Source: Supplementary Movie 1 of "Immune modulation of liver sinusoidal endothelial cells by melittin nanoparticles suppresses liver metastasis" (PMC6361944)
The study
The authors inject peptide-lipid nanoparticles carrying melittin, a cationic host defense peptide, into mice, and ask which liver cells take them up and how the liver's immune state and tumour metastasis respond. Liver sinusoidal endothelial cells (LSECs) form the fenestrated wall of the hepatic sinusoids.

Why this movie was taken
To follow nanoparticles in the liver in real time after intravenous injection. Anaesthetised Actb-EGFP mice were filmed by confocal microscopy through an abdominal imaging window. Green is EGFP, expressed in all cells except erythrocytes and hair, and shows liver structure. Red is DiR-BOA, a lipid-anchored near-infrared dye in the nanoparticle core. Two particles are compared: α-melittin-NPs, and control α-peptide-NPs lacking the melittin sequence. They probably appear as successive clips, with the clock perhaps restarting; which comes first is unsure. The printed clock is min:sec, 00:00 in the first frame and 03:09 in the last. The scale bar is probably 20 µm, as in the matching figure.

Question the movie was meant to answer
Where does each type of nanoparticle go in the liver after injection, and how does this change over time?

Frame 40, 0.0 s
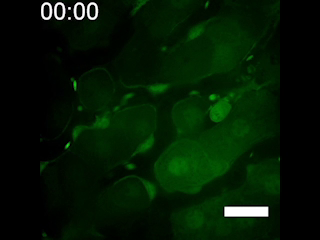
The liver here is at its pre-uptake baseline: blood spaces run between plates of hepatocytes, and no DiR-BOA signal is visible in vessel or cell, so nanoparticles have either not arrived or are below detection.

Hepatocytes are the large, dim EGFP-expressing cells, several with a rounder, brighter nucleus. The dark channels between them are sinusoids, dark because plasma and erythrocytes carry no EGFP. Thin EGFP-positive lines along the hepatocyte borders swell into spindle-shaped bodies, as expected of LSECs, whose flat, fenestrated cytoplasm thickens around the nucleus; some could be stellate or Kupffer cells, since EGFP does not distinguish types. The bright round cell roughly 10 µm across, beside a ragged cell process, is probably a leukocyte or a Kupffer cell. The small bright slivers a few micrometres long in or beside the channels may be platelets.

In general, slow sinusoidal flow brings blood-borne particles against LSECs and Kupffer cells, both strong scavengers, while fenestrae of roughly 100 nm let small particles reach hepatocytes. The experiment asks which route each nanoparticle takes, and whether melittin changes it. Dye staying in the lumen would mean circulation; dye concentrating on the sinusoidal wall, in macrophages or in hepatocytes would point to binding or uptake there.

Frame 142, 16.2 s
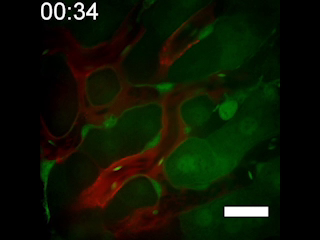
The bloodstream delivers the first pass of α-melittin-NPs, named by the caption at 00:11, into the sinusoids. DiR-BOA appears faintly in one sinusoid at 00:28, and by 00:34 it fills much of the connected network, so within about six seconds flow, not diffusion through tissue, must have spread it. Filling is uneven, with sinusoids at the far side of the field still nearly dark, probably because branches differ in flow and path length.

Most of the dye is still luminal; dark streaks within it are probably erythrocytes displacing labelled plasma. Yet in one upper sinusoid the signal is already stronger and grainy along the wall, with a darker lumen, hinting at early capture by LSECs, although slower plasma near the wall could contribute. Hepatocyte interiors remain largely unlabelled.

The small EGFP-positive slivers change position in every frame, supporting circulating platelets. The large round cell stays in place without obvious dye, so it is adherent or resident, possibly a Kupffer cell.

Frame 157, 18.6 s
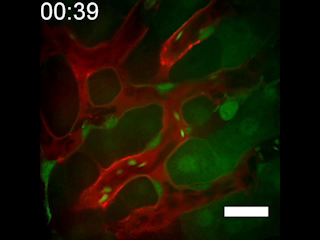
LSECs now appear to be retaining α-melittin-NPs while blood keeps flowing past them. In the lower wide sinusoid, luminal DiR-BOA rises and falls from second to second, probably as erythrocytes displace labelled plasma, yet a thin bright line stays along the wall even when the lumen darkens, as at 00:36. The upper sinusoid shows the same pattern more strongly, its grainy wall brightening around a dimmer lumen. This persistence favours capture at the wall over the earlier alternative of slow plasma, although dye in the space of Disse just behind the LSECs would look much the same here.

Delivery also continues: plasma label reaches farther along the lower far-side sinusoid, which was nearly dark at 00:34. The probable platelets still pass through; five or so lie in the wide sinusoid at 00:39, too briefly to call adhesion. Hepatocyte interiors and the large round cell show no clear uptake, so binding is outpacing any detectable entry into them.

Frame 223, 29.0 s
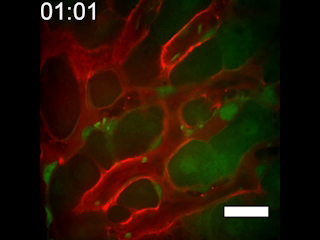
LSECs appear to be accumulating α-melittin-NPs along more of the sinusoidal wall. In the upper sinusoid, the grainy DiR-BOA deposits seen at 00:39 have merged into a nearly continuous bright lining by 01:01. Similar linings now follow both sides of the wide lower sinusoid and edge the far-side branch. They persist while luminal dye fluctuates, strengthening the case for wall capture, probably binding followed by endocytosis. The lumen remains labelled, so circulating particles can still feed the wall. This resolution cannot separate surface-bound, internalised and space-of-Disse dye.

Small bright dots have appeared in dimmer channels. Some shift between frames, while one beside a central hepatocyte stays nearly in place from 00:50, so they may be particle clusters or particles carried on or in cells.

Several probable platelets have gathered beside one spindle-shaped cell and remained about 10 seconds, suggesting adhesion or locally slow flow. Hepatocyte interiors still show no clear uptake. The round cell's dimmer EGFP probably reflects a slight focus shift; dye lies against its process, but entry is unproven.

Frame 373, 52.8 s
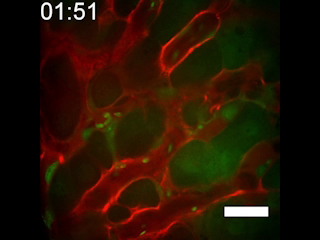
LSECs hold on to the α-melittin-NPs they have captured, but early- and late-filled sinusoids now differ. In the upper and wide lower sinusoids the rapid phase of loading is over: the DiR-BOA lining gains only a few per cent, peaks around 01:10 to 01:30, and in the wide one falls about a fifth below its peak by 01:51, in step with its plasma. In the lower far-side sinusoid, which filled last, the lining gains about 40% until roughly 01:40. LSECs there are probably still catching up. The persistent linings argue against easily washed-off material, though they still cannot show internalisation.

Probable platelets are now clearly arresting: one stays on the wall of the wide sinusoid through this whole interval, others join it from about 01:26, and the group beside the spindle-shaped cell persists. Plasma dye moves past them, favouring adhesion over stagnant flow; whether the particles cause this is unknown. A round cell, probably a leukocyte, is in the upper sinusoid at 01:26 and gone a second later.

The dot beside the central hepatocyte fades and returns at the same spot through 01:51, so it is probably held there, while focus shifts hide it at times. Hepatocyte interiors still show no clear uptake.

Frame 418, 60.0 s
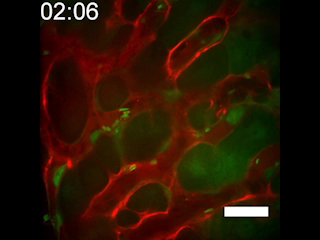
LSECs keep their captured α-melittin-NPs with no visible gain: the DiR-BOA linings of the upper and wide lower sinusoids hold their pattern from 01:51 to 02:06, slightly dimmer, while plasma between them stays labelled. Circulating particles therefore remain available, so the halt may mean that binding sites are filling or that internalisation is keeping pace with binding; the frames cannot decide. The bright rim now seen on the outermost sinusoid came largely into view as the tissue shifted, so it is not new uptake.

The probable platelets on the wide sinusoid's wall stay put through the interval and move with the wall during that shift, strengthening the case for adhesion. Two bodies in the same lumen at 01:58 are gone by 02:01, so flow continues past them. The group beside the spindle-shaped cell grows: a pair arrives at 02:04, forms an arc with the outermost member at 02:05, and remains as a stack at 02:06. Platelets already arrested there probably catch later ones from the blood.

Curled, dye-rich deposits remain beside the large round cell, possibly a Kupffer cell or LSEC fold. Hepatocyte interiors still show no clear uptake.

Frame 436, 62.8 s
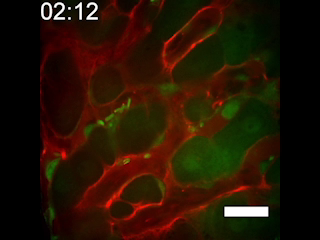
LSECs keep their captured α-melittin-NPs without visible further gain over these six seconds. The DiR-BOA linings of the upper and wide lower sinusoids move with the drifting tissue but keep their pattern, and the plasma is still labelled. The outermost sinusoid's rim fades as it drifts out of view, so this is not loss of particles.

The clearest change is among the probable platelets beside the spindle-shaped cell. At 02:07 the outermost ones lie stacked, but by 02:08 the group forms a roughly end-to-end chain, which holds through 02:12. Flow may have swung the outer bodies around while the cells nearest the wall stayed anchored, which fits loose attachment better than a compact plug. On the wide sinusoid's wall, the arrested bodies do not move, although pairs of others appear in the lumen at 02:08, 02:09 and 02:11 and are gone by 02:12. That channel therefore remains perfused.

Hepatocyte interiors and the large round cell still show no clear uptake.

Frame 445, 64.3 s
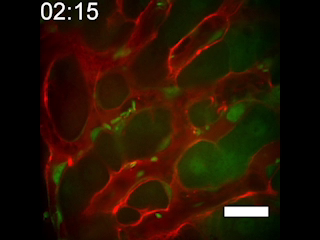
LSECs keep their α-melittin-NPs with no visible gain over these three seconds. The DiR-BOA linings hold their pattern until 02:14, then move together as the tissue shifts at 02:15. The outermost sinusoid's bright rim returns with that shift, which supports the earlier view that its coming and going is a matter of framing and focus. At 02:15 the lining over the small hepatocyte beside the wide sinusoid looks double. This could be LSEC and space-of-Disse faces, but motion or refocusing may also explain it.

Adhesion and flow continue side by side. The platelet chain beside the spindle-shaped cell keeps its shape, and the arrested bodies ride with the wall, while other probable platelets appear in different lumens: two in the upper sinusoid at 02:14, and one in the wide sinusoid at 02:15. An elongated EGFP-positive body becomes distinct in an upper channel at 02:15, perhaps a passing leukocyte or an LSEC body entering focus. Hepatocyte interiors still show no clear uptake.

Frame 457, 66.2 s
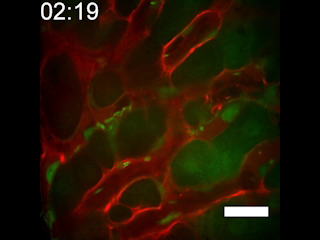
LSECs keep their captured α-melittin-NPs with no visible gain over these four seconds. The DiR-BOA linings of the upper and wide lower sinusoids hold their pattern while the tissue drifts, and plasma between them stays labelled. The doubled lining beside the small hepatocyte comes and goes, faint at 02:16 and clearer again at 02:18. Motion or focus therefore explains it better than two resolved faces of the space of Disse, though a real second layer could slip in and out of the plane.

Perfusion continues past the adherent cells. Probable platelets appear near the wide sinusoid's wall at 02:16 and 02:17, are gone by 02:18, and another lies in its lumen at 02:19, while the arrested bodies and the chain stay in place. The elongated body seen in the upper channel at 02:15 is gone one second later, favouring a passing leukocyte over an LSEC. Another, roughly 10 µm long, appears in the lower far-side sinusoid at 02:19, probably a leukocyte or blurred platelets. Hepatocyte interiors still show no clear uptake.

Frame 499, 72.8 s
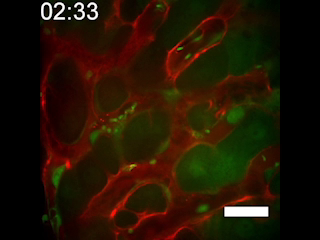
LSECs still carry α-melittin-NPs in the same linings, but the upper and wide lower sinusoids are slowly dimming. By 02:33 their DiR-BOA lining is a quarter to a third below its peak of about 01:10 to 01:40, and plasma label has fallen by about a quarter, while EGFP in the central hepatocyte is unchanged. The far-side lining has not dimmed. Falling plasma dye, bleaching or a slowly tilting focal plane could each contribute, so this does not show that LSECs release particles.

The blood cells change faster. In the upper sinusoid, a cluster of about five probable platelets appears at 02:26 and is gone by 02:27, while one sliver near the wall stays from 02:26 to 02:33, possibly a new arrest. The elongated body in the lower far-side sinusoid has gone by 02:21, supporting a passing cell. In the wide sinusoid, bodies come and go beside the arrested ones, which hold.

The platelet chain beside the spindle-shaped cell persists but looks more broken at its base by 02:33. There, small DiR-BOA dots become distinct, after mixed-signal bodies lay nearby from 02:24. They may be particle clusters or particles on platelets or LSEC surfaces; one frame cannot show whether they are held. Hepatocyte interiors still show no clear uptake.

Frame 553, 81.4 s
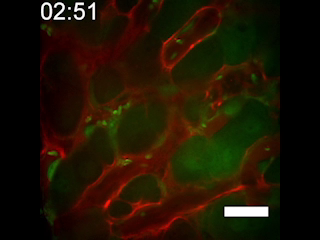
LSECs keep α-melittin-NPs in their linings through another 18 seconds, though the DiR-BOA lining of the upper and wide lower sinusoids is now about 40% below its peak and plasma about a third down. The lower far-side lining keeps its strength while its own plasma dims, so it stands out more. Capture there clearly outlasts the plasma supply. Above the large round cell, the channel's ragged rim sharpens at 02:48 to 02:51. The tissue shifts at the same time, so a new plane explains this better than fresh capture.

The sliver in the upper sinusoid has now stayed by the wall from 02:26 to 02:51 while other bodies come and go, creeping only about 2 µm along it. That supports a real platelet arrest on a slightly yielding attachment. In the lower far-side sinusoid, single and clustered bodies change from frame to frame, so blood still flows.

The DiR-BOA dots by the platelet chain remain close together until 02:48, which favours particles held on platelets or LSEC surfaces over free clusters. Their weakness at 02:51 may mean release or loss of focus. The chain persists, and hepatocyte interiors still show no clear uptake.

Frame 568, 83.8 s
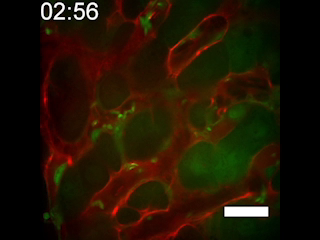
LSECs keep their α-melittin-NPs with no visible gain over these five seconds. The DiR-BOA linings of the upper and wide lower sinusoids travel with the drifting tissue and keep their pattern, and plasma stays labelled. The outermost sinusoid's rim returns as it shifts into view, so it is not new capture.

Blood cells still pass quickly. A bright pair or small clump appears in the lower far-side sinusoid only at 02:55. At 02:56 a V-shaped body lies in the wide sinusoid, and an irregular EGFP-positive mass fills part of an upper channel. This mass is probably clumped platelets or a deformed leukocyte. DiR-BOA streaks beside it may be particles it carries, but one frame cannot show that.

The sliver in the upper sinusoid slides a further 2 µm or so along the wall from 02:52 to 02:55, faster than before, and is only faintly visible at 02:56. The platelet's attachment is probably giving way, although focus could also hide it. The wide sinusoid's adherent bodies and the platelet chain hold, and hepatocyte interiors still show no clear uptake.

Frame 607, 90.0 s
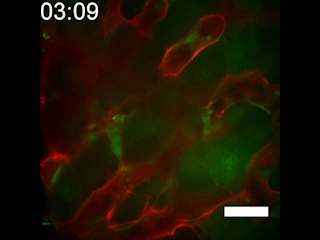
LSECs still hold α-melittin-NPs at 03:09, with the upper and wide lower sinusoids outlined by DiR-BOA and plasma between them still labelled. Those linings have dimmed to roughly half their peak, already before the focal plane shifts at 03:09, when the spindle-shaped cell broadens and the far-side hepatocyte outlines blur. The lower far-side lining stays at full strength, so dye has not simply faded everywhere, and the dimming probably mixes falling plasma supply with a drifting plane. Particle loss from LSECs is possible but not shown. Thin dye strands cross the small hepatocyte beside the wide sinusoid from about 02:57. They probably mark LSEC wall seen face-on over its surface rather than uptake, and no hepatocyte interior clearly fills with dye.

The irregular mass in the upper channel is gone by 02:58, confirming a passing body. Slivers lie along the upper sinusoid's wall from 02:58 to 03:05, so platelets continue to settle or linger there. A bright oval body crosses the wide sinusoid at 03:07, so flow continues.

Capture at the sinusoidal wall is clear, but without a control particle its dependence on melittin cannot be judged.

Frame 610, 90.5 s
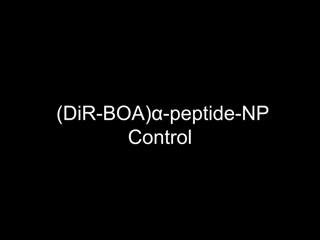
No liver tissue is visible in this interval: a title card ends the α-melittin-NP clip and introduces the control, α-peptide-NPs.

The comparison can now test what the first clip could not. These control particles carry the same DiR-BOA core but lack the melittin sequence. If LSECs capture α-melittin-NPs because of melittin, perhaps through its positive charge meeting the negatively charged endothelial surface, control dye should stay mainly in plasma, with little stable lining. In zebrafish embryos, switching liposomes from neutral to cationic made them adsorb to vessel walls in less than a minute (PMC7371701), so the idea is plausible at this speed. If LSECs scavenge either particle, a similar lining should form within about 30 seconds of arrival. Dye concentrating in Kupffer cells or hepatocytes would point to a different route. Platelet arrest also deserves comparison, since its cause is unknown. A new field or animal could differ in flow, so wall signal should be judged against plasma signal.

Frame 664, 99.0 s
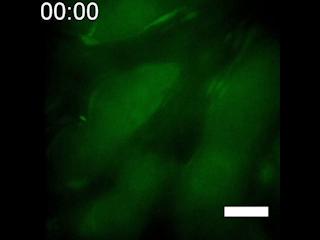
The liver in this new control field is at its pre-uptake baseline: no DiR-BOA is detectable in plasma, vessel wall or cells, so α-peptide-NPs have not arrived or are still below detection. Any later dye can therefore be read as delivery from blood.

Hepatocytes again form broad, dim EGFP-expressing plates separated by dark blood channels. The main channel is about 20 µm wide, two to three times the 7 to 10 µm sinusoids of the first clip, so it may be a sinusoidal junction or a small venule. That matters because venular endothelium need not scavenge as LSECs do. A thin EGFP-positive line along the uppermost hepatocyte thickens into a spindle, probably an LSEC body, although a stellate cell is possible. Several parallel slivers lie where a channel meets a hepatocyte plate, and another sits alone across the field. They are probably platelets, though one moving cell sampled repeatedly could also give parallel streaks, and one frame cannot separate arrest from transit.

The vessel borders are softer than in the first clip, so a thin dye lining could be harder to detect here.

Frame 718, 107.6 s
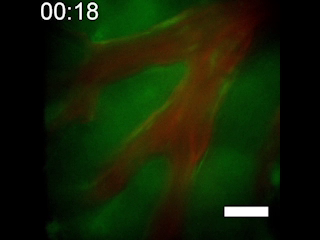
The bloodstream has now delivered control α-peptide-NPs throughout these blood channels. DiR-BOA is still undetectable at 00:16, appears in the main channel at 00:17, about seven seconds after the injection caption opens, and fills the branching lumens by 00:18, so flow must have carried it. The dye is broad and fairly diffuse across the channels, as expected of labelled plasma, with a few brighter streaks near the lower junction that may reflect uneven mixing or blood cells. EGFP-positive borders overlap the dye, but no distinct DiR-BOA lining stands out from the lumen. This first pass is too early to exclude LSEC capture, since the melittin particles also began mostly in plasma. Hepatocyte interiors show no clear uptake.

Before arrival, the parallel slivers changed number and shape, and an irregular bright clump held against one wall from about 00:08 to 00:11 was gone by 00:12. Most were therefore passing or loosely held, probably platelets, rather than firmly arrested. An oval body about 10 µm long, seen only at 00:03, was probably a leukocyte in transit.

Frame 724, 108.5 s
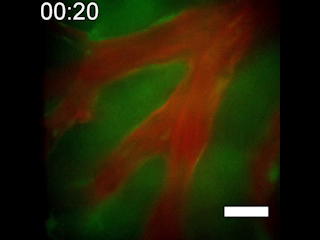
The bloodstream is still loading the sinusoids with control α-peptide-NPs: DiR-BOA in plasma climbs at each step from 00:18 to 00:20, most strongly below the main junction, and reaches farther into the side branches and the separate sinusoid across the hepatocyte plate. Broad filling across the lumens fits a rising plasma concentration.

A thin DiR-BOA edge now follows the LSEC border of the central hepatocyte, and a small patch brightens at a ragged wall corner. This could be early binding, so melittin may not be needed for all wall contact, but the edge is only slightly brighter than the plasma beside it. It must persist as the lumen dims to count as capture. The faint haze over hepatocytes is probably out-of-focus plasma, since no distinct structures inside them fill with dye.

Probable platelets stretch into flow-aligned streaks at 00:19 and are gone by 00:20, so blood moves quickly. The oval EGFP-positive cell beside the separate sinusoid stays put, so it is resident or adherent.

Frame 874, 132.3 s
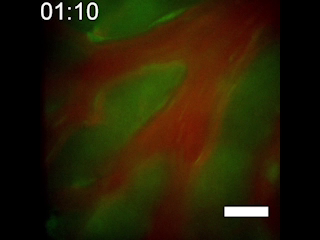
Control α-peptide-NPs remain mainly in circulating plasma, without the LSEC lining that formed in the first clip. Luminal DiR-BOA falls about 15% from 00:20 to 00:30, probably as the first bolus mixes into the blood, then stays level to 01:10. The thin dye edge on the central hepatocyte's border, only about 5% above plasma at 00:28, does not build up and is lost in the plasma by 00:45. α-Melittin-NPs had by 30 s after arrival a lining about one and a half times as bright as plasma, so the contrast supports melittin-dependent capture, although softer focus and a wider vessel could hide a weak lining. The ragged wall corner keeps a faint patch, so minor local retention is possible.

Many probable platelets appear as compact bodies throughout the lumens at 00:45 and are gone by 00:46. They are therefore in transit, perhaps during a brief slowing of flow.

Hepatocytes gain a diffuse dye haze as the plasma fills, and it creeps up further while plasma is level. From about 00:35 a faint, branching dye structure also appears within the outline of the central hepatocyte, over spots that lack EGFP. Out-of-focus plasma plus dye in a crossing vessel or a gap between cells is likelier than uptake, but slow spread beyond the lumen is not excluded.

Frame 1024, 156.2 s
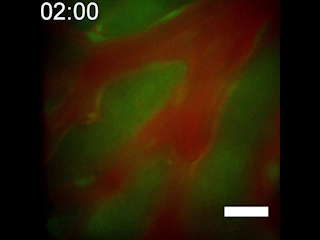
Control α-peptide-NPs keep circulating in plasma with little retention by LSECs. About 100 s after arrival, DiR-BOA still fills the lumens broadly, with no decline from 01:10, and the vessel wall has not become a continuous bright lining. α-Melittin-NPs had established such linings well before the same stage, so the case for melittin-dependent capture strengthens.

Some wall contact remains possible. The ragged wall corner keeps a small patch of mixed EGFP and dye, more distinct at 02:00, and a thin edge recurs at the lower junction. That edge weakens at 01:35 and 01:43 while the oval cell by the separate sinusoid also fades, so focus probably explains its coming and going. Bright mixed-signal slivers on the central hepatocyte's border at 01:52 are gone a second later, suggesting passing platelets rather than stable binding.

Blood still flows: a roundish cell, probably a leukocyte, enters at 01:26 and crosses the upper channel at 01:27, and a blurred EGFP-positive body appears beside the central hepatocyte at 02:00. The faint branching dye structure over the central hepatocyte persists in place and stands out slightly more, while the haze around it rises a few per cent. A crossing vessel or intercellular gap still fits better than hepatocyte uptake.

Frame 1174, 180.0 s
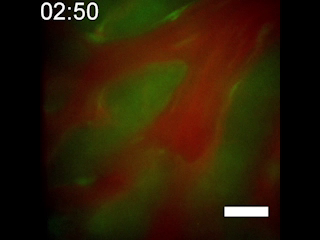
Control α-peptide-NPs are still circulating in plasma about two and a half minutes after arrival, and the LSECs have built no stable lining. DiR-BOA fills the main lumen and its branches without clear decline from 02:00. By a similar time after arrival, α-melittin-NPs had long outlined the walls, so persistent plasma supply without wall build-up strengthens the case for melittin-dependent capture, within the limits of one softer field per particle.

The thin edge at the lower junction and the ragged corner's patch weaken at 02:17 and 02:25, sharpen at 02:33 and 02:42, then soften at 02:50. Their joint cycling fits tissue motion through focus, so neither shows progressive uptake, though slight retention at the corner remains possible.

Blood still flows: the EGFP-positive body beside the central hepatocyte is gone by 02:08, and slivers, probably platelets, appear near the far wall at 02:33 and in the upper channel at 02:50. Hepatocyte interiors show no clear uptake.

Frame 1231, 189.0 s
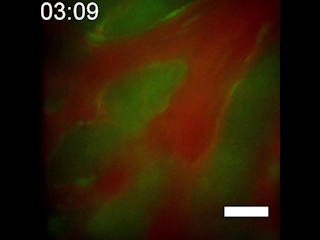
Control α-peptide-NPs are still mainly in circulating plasma at the end of the clip, nearly three minutes after arrival. DiR-BOA fills the main lumen and branches without decline, and LSECs have not formed the bright, continuous lining that α-melittin-NPs produced within about 30 s: nowhere along the measured walls does dye rise above the lumen beside it.

A thin mixed EGFP and dye edge does follow much of the far wall at 03:09, but it weakens at 03:00 and returns as the outlines sharpen, and the channel's edge has shifted outward by about 2 µm over the clip. A similar edge on the central hepatocyte at 03:00 is gone by 03:03. Focus or passing cells probably explain these changes, though weak LSEC binding remains possible. A striped body beside the far wall at 02:53, probably platelets, is gone by 02:56, so blood still flows.

Together the clips support melittin-dependent capture at the sinusoidal wall, probably by LSECs. They do not prove internalisation, and one softer control field with wider vessels limits the comparison. Hepatocyte haze here ends about a third higher than soon after arrival while plasma is nearly level. A drifting plane or slow spread beyond the lumen could explain that, so neither particle clearly enters hepatocytes within three minutes.

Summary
Hepatic sinusoids carry blood between hepatocyte plates, and LSECs form the first surface that particles meet. Both clips, each with its own clock, begin without detectable DiR-BOA. α-Melittin-NPs appear at 00:28 and fill much of the network by 00:34, so flow delivers them. Dye then builds along the sinusoidal wall, and by 01:01 linings mark the upper and wide lower sinusoids at about one and a half times the plasma signal or more. These peak between about 01:10 and 01:40. The last-filled far-side lining gains until about 01:40 and then holds to 03:09, while the other two slowly dim to about half and their plasma by about a third. Control α-peptide-NPs reach the field at 00:17, fill the lumens by 00:18 and stay level there from about 00:30 to 03:09, with no wall signal clearly above plasma after 00:30. The contrast fits melittin-promoted binding by LSECs, probably followed by endocytosis, which this resolution cannot show; LSECs can internalise receptor-bound cargo with half-lives of 10 to 17 s (PMC8542980). Probable platelets and leukocytes keep passing in both clips, so perfusion continues. Hepatocyte interiors never clearly fill with dye.

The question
Α-Melittin-NPs go from plasma to the sinusoidal wall within about 30 s of arrival and mostly stay there, although some remain in circulation (00:34, 01:01, 02:06, 02:51). Control α-peptide-NPs stay mainly in plasma for nearly three minutes (00:18 to 03:09). The movie answers clearly where most visible dye lies over this period, but only partly which cells take it up. EGFP does not identify LSECs, surface-bound, internalised and space-of-Disse dye look alike, and Kupffer cells are unmarked. Each particle has one field. The control's main channel is about 20 µm wide, against 7 to 10 µm for sinusoids in the first clip, so it may be a venule or junction with less scavenging wall, and its softer focus could hide a weak lining. Later redistribution is not covered.

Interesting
1. Probable platelets arrest in the melittin clip only after dye arrives: beside a spindle-shaped cell from about 00:44, on the wide sinusoid's wall from 00:58, with more joining the first group at 02:04. No comparable lasting cluster is resolved in the softer control. Melittin-loaded endothelium might attract them, or imaging or surgery might. Persistence is fairly certain; identity and cause are not. Anti-CD41 or anti-GPIbβ labelling and arrest counts with each particle, vehicle and no injection would test this.

2. LSEC loading stops in the early-filled sinusoids while plasma remains labelled, then their linings dim, yet the far-side lining does not. Binding sites may saturate, only a melittin-poor fraction may still circulate, and falling plasma dye, bleaching or a tilting focal plane may cause the dimming. The linings are not broadly saturated on the display. I am confident of the difference, not of its cause. Z-stacks, a second injection with a different dye, and blood sampling would separate these.

3. The large round cell shows no clear dye inside, while curled, dye-rich deposits lie beside it and another compact deposit stays by an EGFP-bright cell at the field's edge. If the round cell is a Kupffer cell, LSECs may outcompete it early; the deposits could be macrophage processes or LSEC folds. My confidence is low. F4/80 and CD146 labelling with three-dimensional imaging, then macrophage depletion, would test it.

4. In the control, hepatocyte haze rises by about a third while plasma stays nearly level, and a faint branching dye structure appears within the central hepatocyte's outline from about 00:35, over spots lacking EGFP. Focus drift and a crossing vessel are the simplest explanations; passage of particles or free dye through fenestrae is an alternative. Z-stacks and longer imaging would decide.

